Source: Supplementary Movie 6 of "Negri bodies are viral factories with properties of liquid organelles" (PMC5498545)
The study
The authors infect cultured cells with rabies virus and study the physical nature and behaviour of Negri bodies, the cytoplasmic inclusions where the virus transcribes and replicates its RNA.

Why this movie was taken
It is part of the live imaging of untreated infected cells. BSR cells (a BHK-21 hamster kidney clone) were infected with rCVSN2C-P-mCherry, a recombinant virus whose phosphoprotein P is fused to mCherry, and imaged at about 16 h post infection at 37 °C by epifluorescence (63× oil objective). Single greyscale panel: bright is P-mCherry. The paper calls intermediate and large inclusions Negri bodies, and considers small dots to be probably condensed viral ribonucleoproteins (RNPs). Scale bar 5 µm. A clock is printed at upper left; whether it shows time post infection or time of day is unsure, and the frame interval is not stated.

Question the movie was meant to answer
How do the P-mCherry-labelled inclusions and small dots behave over time, and is there any relation between them?

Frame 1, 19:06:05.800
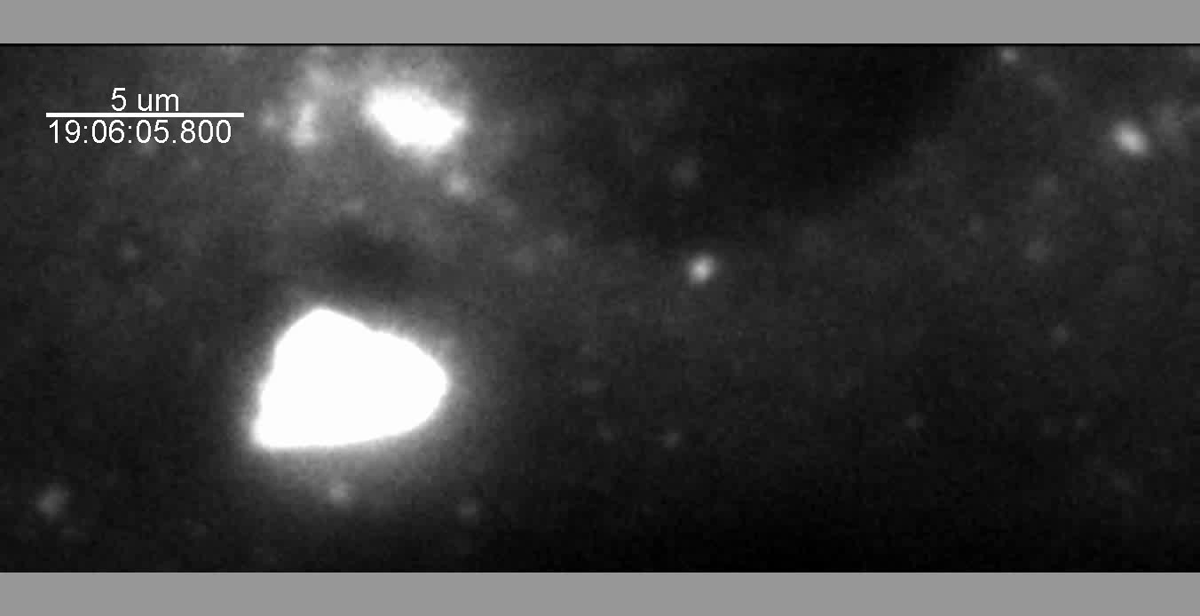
This infected BSR cell has concentrated much of rabies virus's replication machinery into a few cytoplasmic Negri bodies. P links the viral polymerase L to the N-coated genome and also holds newly made N until it can wrap fresh RNA, so P-mCherry marks places where these partners gather. It does not report RNA synthesis itself. Other work shows that these inclusions lack an enclosing membrane at first and behave like liquid droplets, rounding up and fusing, while new RNPs must eventually leave to seed other sites or be packaged into virions.

At this moment infection is well established: one inclusion about 5 µm across dominates, a second of roughly 2.5 µm lies nearby, and fainter P-mCherry fills the surrounding cytoplasm as a dilute pool. The large body is angular, with one flattened side and a slight notch, rather than the sphere surface tension would favour; neighbouring organelles or cytoskeleton may be deforming it, or it may have fused recently. Its signal is saturated, so internal structure cannot be judged.

Scattered small dots, some close to both inclusions and others many micrometres away, are probably condensed RNPs. One frame cannot tell whether they were released, are arriving or formed independently; following their movements will test that relation.

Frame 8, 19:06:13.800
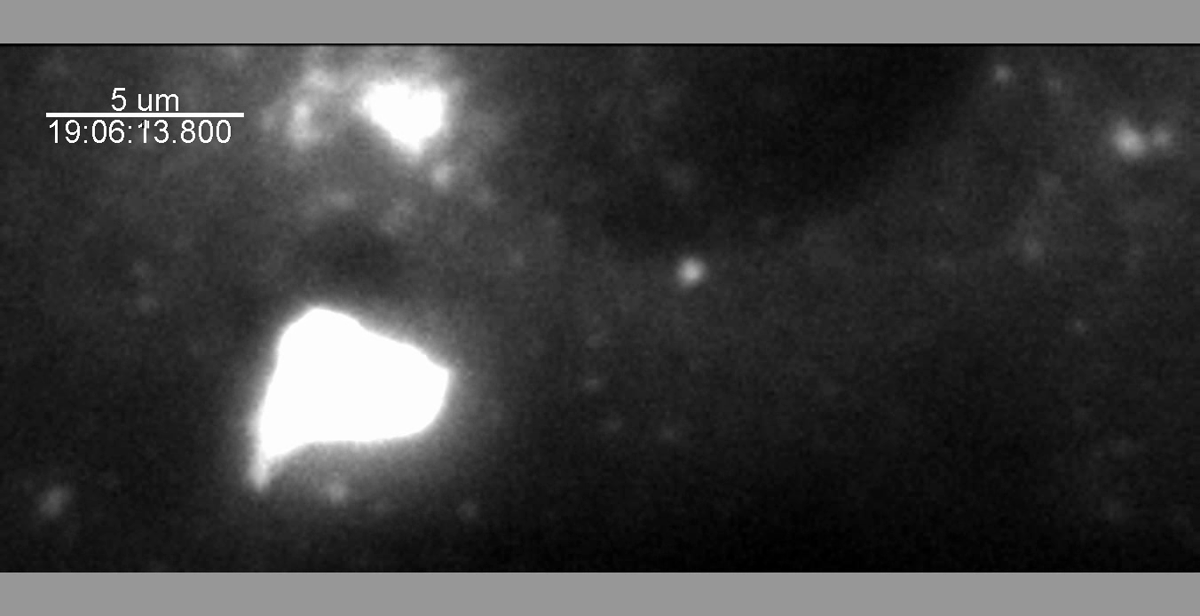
The large Negri body is being drawn out at one corner, as expected for a soft, liquid-like inclusion under a local pull. That corner first became blunter over about six seconds, then sharpened by 19:06:12.8. One second later it had become a narrow spike roughly 1 µm longer, leaving the adjacent flat side concave. The opposite end also turned from rounded to pointed, while most of the body held its position, so the whole inclusion did not simply drift. Relaxation after fusion alone would round the body, so this favours outside forces over my earlier alternative of a recent fusion.

The spike's speed, near 1 µm/s, would suit a motor pulling viral material along a microtubule, but neither is labelled, and moving organelles or cytoplasmic flow could also stretch it. The P-mCherry in the spike remains continuous with the body, so nothing has been released yet. The smaller inclusion became more compact, and the separate dots shifted only slightly.

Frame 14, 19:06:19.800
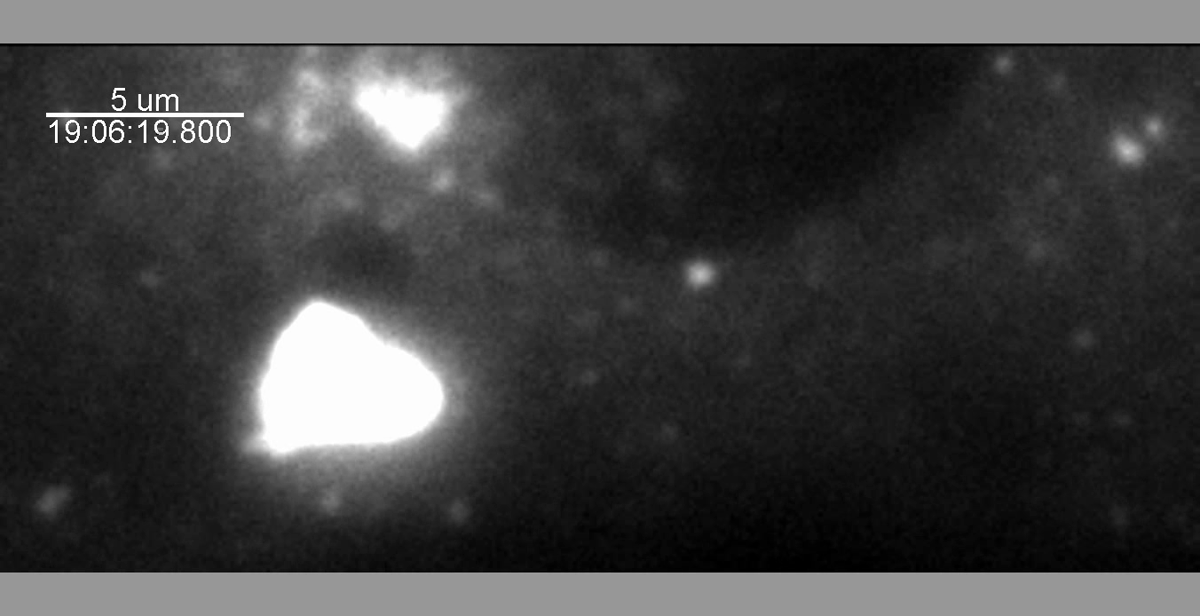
The large Negri body pulled its spike back in and then put out another at the same corner, so this looks like a contest between a local pull and the inclusion's own tendency to minimise its surface. The first spike retracted within about two seconds, leaving a blunt corner at 19:06:15.8, while the pointed opposite end rounded up and stayed round. This recovery supports a liquid-like body, although an elastic one could also recoil.

The corner sharpened again at 16.8, and by 17.8 it had a thinner, dimmer extension, ending in a bead joined by a neck at 18.8. The bead could be an RNP-sized piece being drawn out, or a small dot docking. It did not visibly escape: at 19.8 only a short, dim nub remains against the corner, roughly 1 µm back from the bead's position. Repeated pulling at one site fits intermittent motor engagement, still unproven. Elsewhere, separate dots only jittered, and two neighbouring dots reoriented without merging.

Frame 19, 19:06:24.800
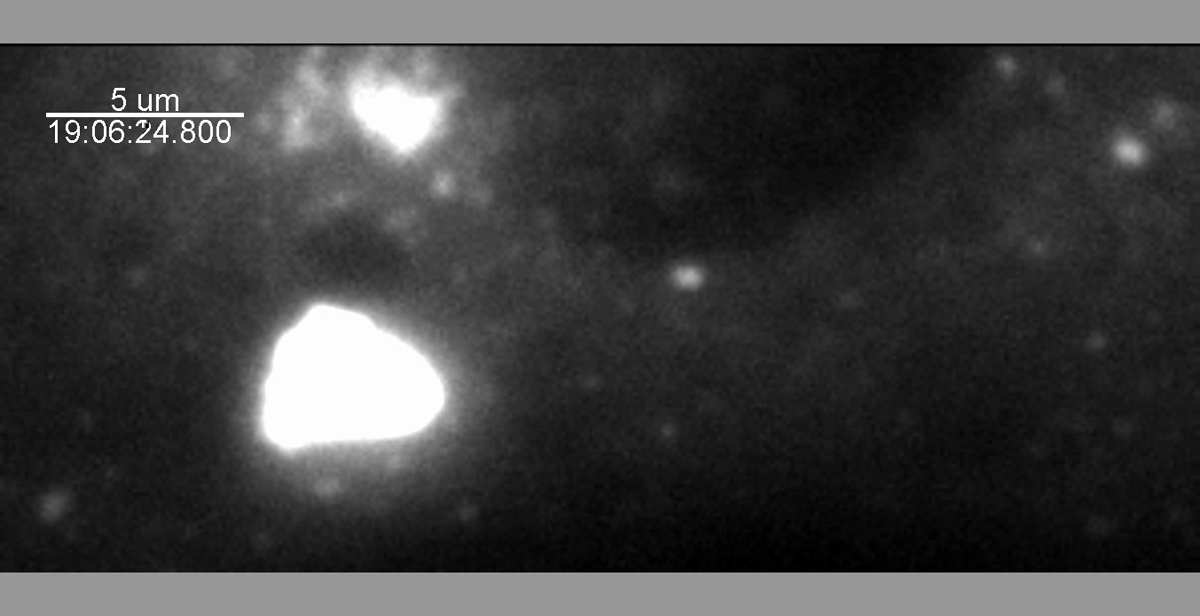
The large Negri body has taken its protruding tip back in and smoothed its surface, so this second pull also ended without visible release. The dim nub persisted at 20.8, became a bright stubby lobe joined to the body at 21.8, and was gone by 22.8. The corner then stayed blunt, and the indented neighbouring side filled out somewhat by 24.8. Surface tension smoothing a liquid would do this within seconds, but elastic recoil or the docking and absorption of a small dot remain possible.

The body is still roughly triangular, so local relaxation has not produced a sphere. Surrounding structures probably constrain it; a P-poor patch beside its apex could be an organelle pressing there, though nothing identifies it.

Among the separate dots, the fainter member of the neighbouring pair moved away, widening their gap from about 0.9 to 1.3 µm, so they are unlikely to be rigidly joined. The dot beside the probable nucleus shifted by only a few tenths of a micrometre, with no sustained run.

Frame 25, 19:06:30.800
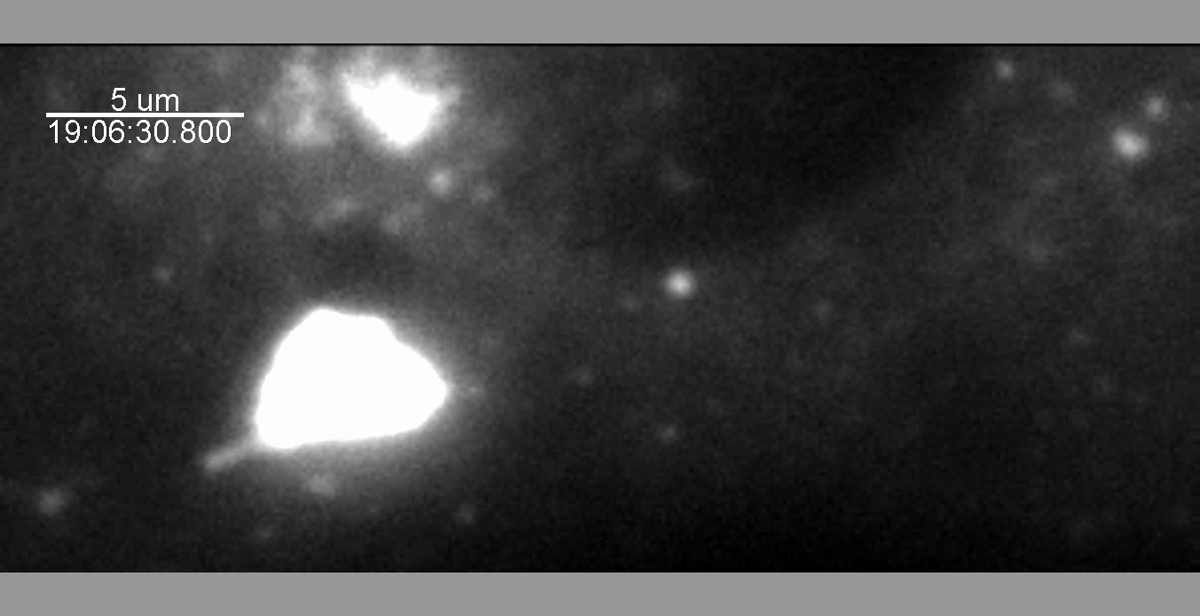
The large Negri body is now giving up a thin strand of P-rich material at the corner facing away from the probable nucleus, its clearest candidate yet for RNP export. That corner was blunt at 19:06:29.8; one second later a straight strand about 1.4 µm long extends from it, slightly brighter toward its tip. The body barely moved, so the force is local. A rate of at least 1.4 µm/s suits motor transport along a microtubule, and RNPs are reported to be ejected from Negri bodies and carried across the cytoplasm on microtubules (PMC9767369), but neither is labelled here. No dot was visible just outside this corner beforehand, which favours outward pulling, although a fast dot could have arrived between frames. The strand remains attached.

The opposite end is also active: a small point appeared at 27.8, vanished, and returned at 29.8. A faint dot has been sitting about 1.1 µm beyond this end, clearly since 27.8, and by 30.8 the gap has narrowed to about 0.7 µm as the end points toward it, so it was not released from that point. Fast motion also occurs far from the inclusion: a dot about 16 µm away probably ran about 1.8 µm between 26.8 and 27.8, and moved about 1.1 µm back between 28.8 and 29.8.

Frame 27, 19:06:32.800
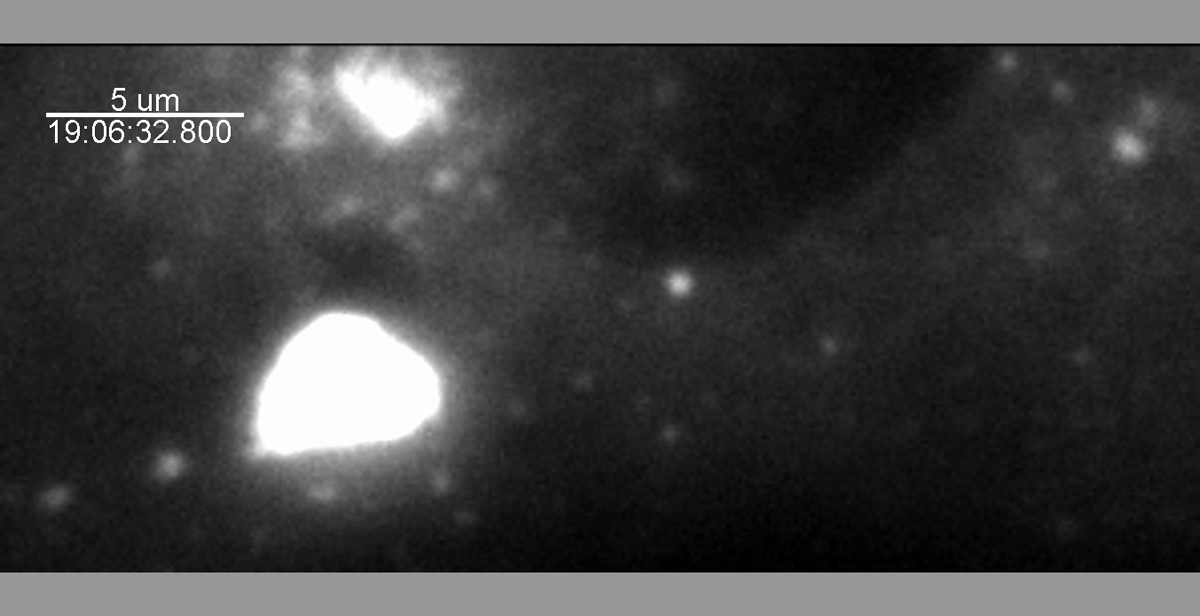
The large Negri body has now released a piece of P-rich material, the first visible separation in these notes. By 19:06:31.8 the strand is gone: a compact round dot lies about 1.9 µm from the corner, with a clear gap behind it and only a short stub left on the body. A liquid thread stretched this way would be expected to pinch off, its outer part rounding up while the remainder is drawn back. The dot is probably condensed RNPs. It advanced about 0.6 µm beyond the former strand tip, then only about 0.3 µm in the next second, so the pull apparently weakened. Its outward path suits microtubule transport, still unproven, and some of the earlier strand could have been a fast dot blurred during exposure.

The opposite end became blunter. A faint nub on its lower side at 31.8 was followed by a new, bright dot roughly 1.4 µm from the body, where none had been one second before. That sequence makes a second release likely, although no frame shows a neck parting. The faint dot that had sat close to this end is no longer there; a similar one lies about 1.8 to 2 µm away, probably the same dot after an outward run of about 1.1 µm.

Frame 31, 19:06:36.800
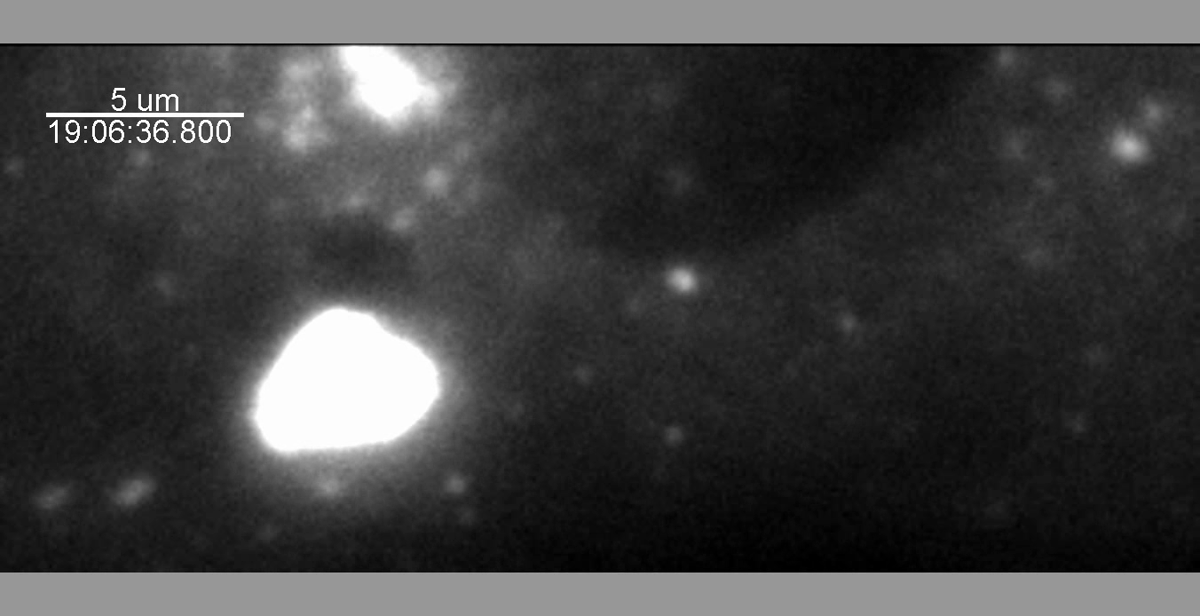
The released P-rich dot, probably condensed RNPs, is still moving away from the large Negri body, while the inclusion heals the site it left. The remaining stub was taken in by 19:06:33.8 and the corner has stayed rounded, as a liquid surface would do once the pull ends. The dot travelled about 1.2 µm in four seconds and is now roughly 3.5 µm from the inclusion. It advanced in steps of 0.3–0.4 µm, paused between 34.8 and 35.8, then moved about 0.6 µm. This outward stop-and-go path fits intermittent motor transport better than free diffusion, though microtubules are unlabelled. Its gap to the next dot has narrowed to about 2 µm without contact.

The likely second release beside the opposite end has only jittered by a few tenths of a micrometre, so nothing yet shows it being carried away. Elsewhere, a dot about 10 µm away jumped about 0.8 µm in one second, then partly reversed. The smaller inclusion also moved, its near edge shifting about 0.5 µm away from the large body in two seconds and carrying part of it beyond the field, so displacement is not limited to small dots.

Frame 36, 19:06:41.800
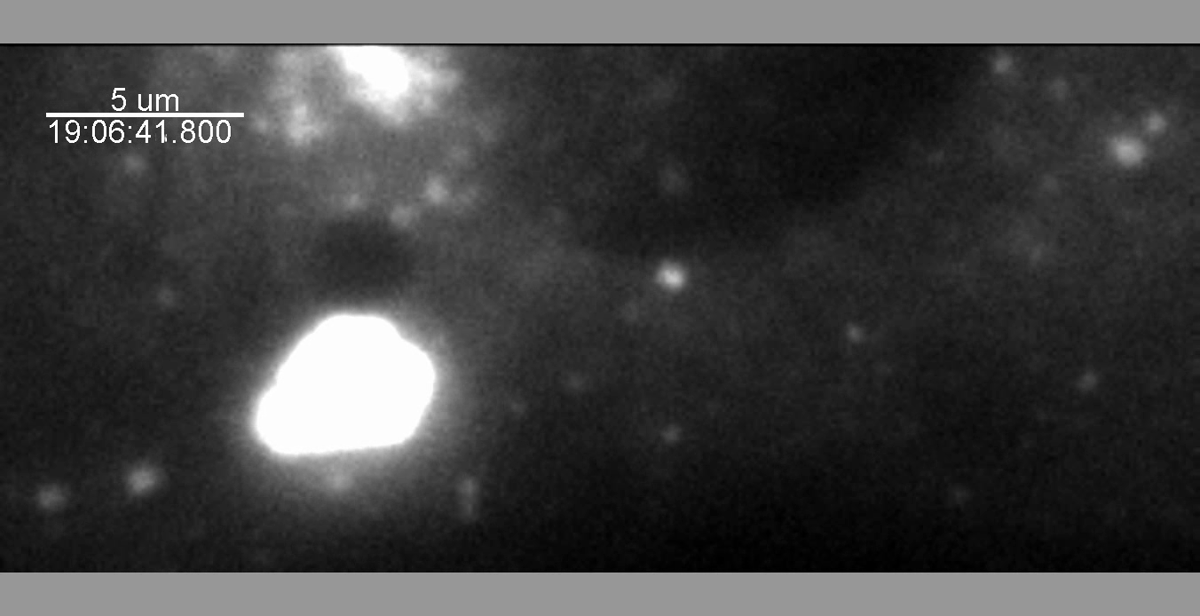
The released P-rich dot, probably condensed RNPs, has stopped moving outward: it drifted roughly 0.4 µm back toward the large Negri body, half of that in the first second, and then made only small steps. It is still about 3 µm away and clearly detached. Its gap to the next dot has reopened to about 2.4 µm. A motor could have let go, or opposing motors could be pulling it back, but such small steps also fit confined diffusion, so my case for continued transport is weaker; the initial fast release remains the better evidence.

The Negri body keeps its volume roughly in place while its outline yields. Its apex, pointed until about 19:06:39.8, is now broad and flattened where it faces the P-poor patch, which has become darker and better defined. An organelle pressing on a soft droplet would do this, though a focus shift could also sharpen the patch.

On the flank facing the probable nucleus, a small dot became clear about 1 µm off at 37.8, and by 41.8 a faint dot lies only about 0.5 µm from the edge, where contact cannot be resolved. Beside the opposite end, two dots have drawn together from about 0.9 to 0.5 µm and look nearly continuous, but fusion is not established.

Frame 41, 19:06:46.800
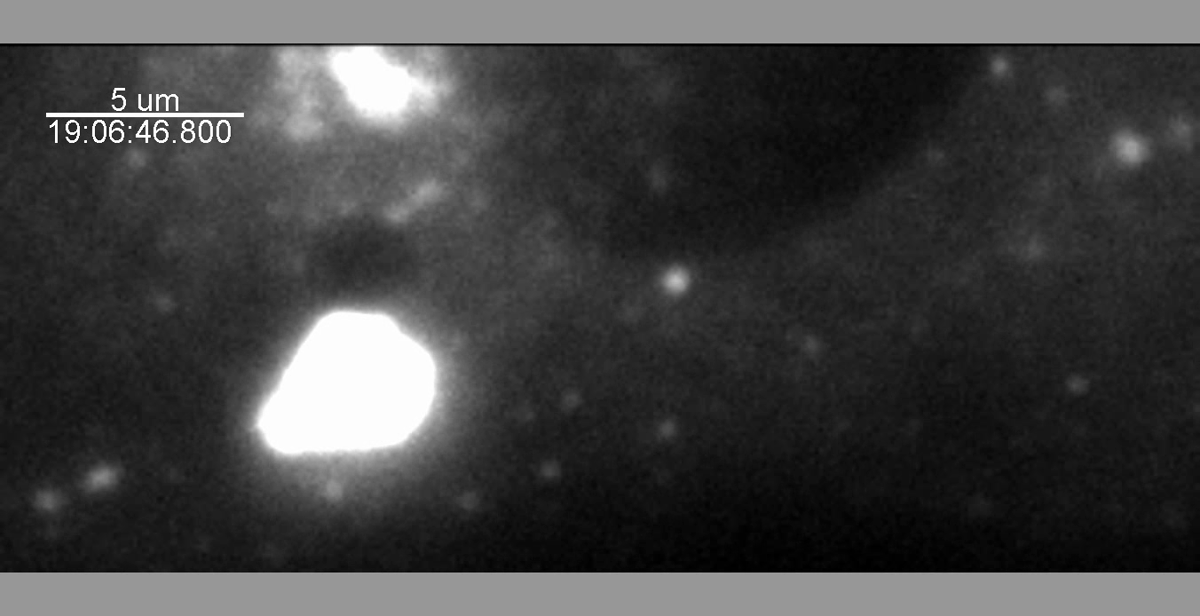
The large Negri body has kept its shape and released nothing visible, so the activity is now among small P-rich dots, probably condensed RNPs already free in the cytoplasm. The dot it released earlier has resumed moving outward: after its backward drift, it jumped about 0.6 µm between 19:06:42.8 and 43.8, then slowed, and is now about 4 µm away. That revives the case for intermittent transport, although microtubules are unlabelled.

The two dots beside the opposite end had not fused. They stayed together until 44.8, then one left at roughly 0.7 and then 1.1 µm/s, reaching about 2.2 µm from its nearly stationary partner. Which of the two left cannot be settled while they overlapped, but it may be the likely second release, since that was the nearer to the inclusion and the runner departed from that side. Such a sustained directed run fits motor transport better than diffusion. Not all traffic leads away: a distant dot moved about 1.1 µm toward the inclusion side, mostly in two jumps.

The inclusion's apex remains flattened beside the persistent P-poor patch, supporting a lasting obstacle. Beyond that patch, two dots now form a short rod; merging is unresolved.

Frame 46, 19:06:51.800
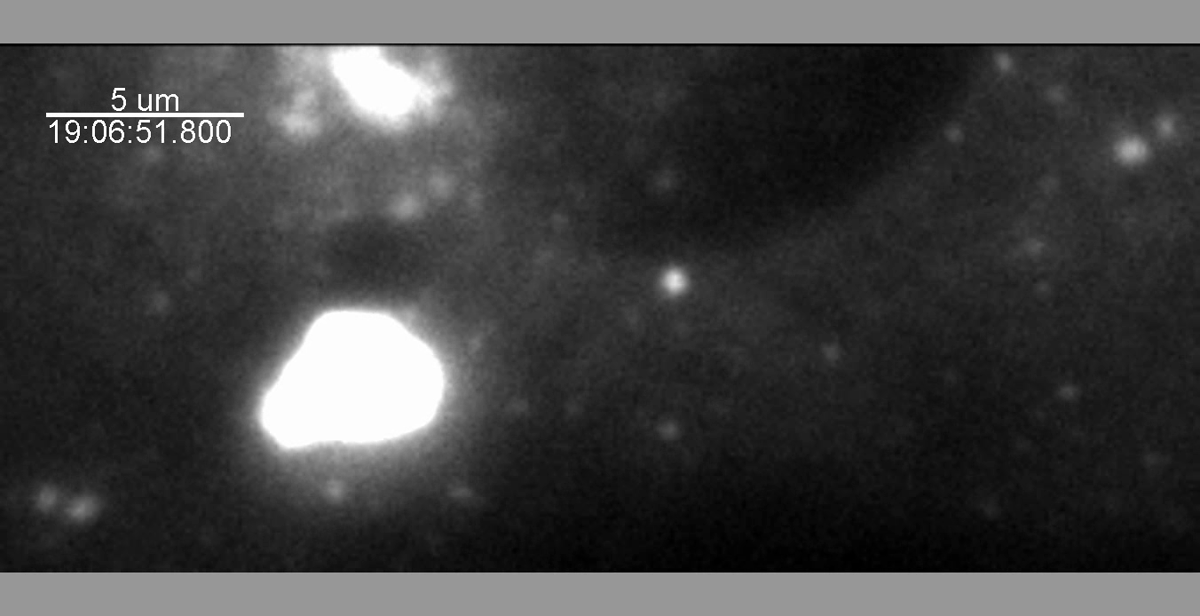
The released P-rich dot, probably condensed RNPs, is drawing up beside another dot rather than simply travelling outward. It drifted about 1 µm in five seconds while its neighbour stayed almost still, so their gap shrank from roughly 1.5 to 0.9 µm. This slow, fairly steady approach, about 0.2 µm/s, could be hesitant motor transport, cytoplasmic flow or confined diffusion. Two peaks remain, so contact has not become fusion. Beyond the P-poor patch, the short rod has likewise resolved into two dots about 1 µm apart: they were neighbours, not a merger.

The runner that left the opposite end is no longer traceable. A dot about 2.7 µm further along at 19:06:47.8 may be the same one, but it then vanished, perhaps moving out of focus.

The large Negri body bulged only slightly on its nucleus-facing side, where a shallow notch at 47.8 smoothed out and a small shoulder point stands out from 50.8. The dot about 1 µm off that flank brightened at 48.8 and stayed. A dot had already been traceable close to this flank for about ten seconds, so the brightening is more likely a rise into focus than a new release.

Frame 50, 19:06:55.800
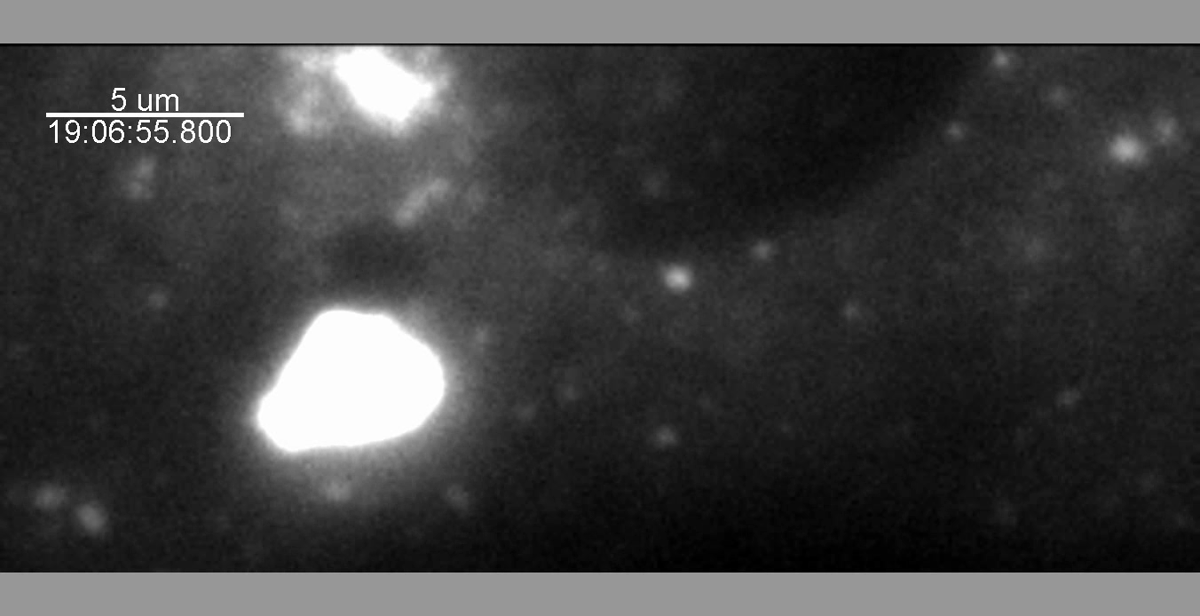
A small P-rich dot beside the probable nucleus, far from the large Negri body, appears to give off a piece of itself. It stayed compact until 19:06:53.8, then at 54.8 a thin, curved strand ran from it about 2 µm along the nuclear border. One second later the strand was gone, leaving a new dot about 2.2 µm away and the original in place, about a fifth dimmer than just before. The original had brightened by roughly 15 to 20% from 49.8, however, and has now only returned to about its earlier level. It may therefore have passed on a small dot that had recently joined or overlapped it, rather than divided. The speed and curved path suit motor transport along a microtubule skirting the nucleus. A faint spot lay farther along this border at 53.8, so a fast passing dot blurred during exposure could leave the same trace.

The released dot and its neighbour separated slightly, to about 1.2 µm, without fusing. Beyond the P-poor patch, the two dots again form a continuous rod that has persisted since 53.8, so my verdict of mere neighbours was premature. The Negri body only flexed at its apex and released nothing visible.

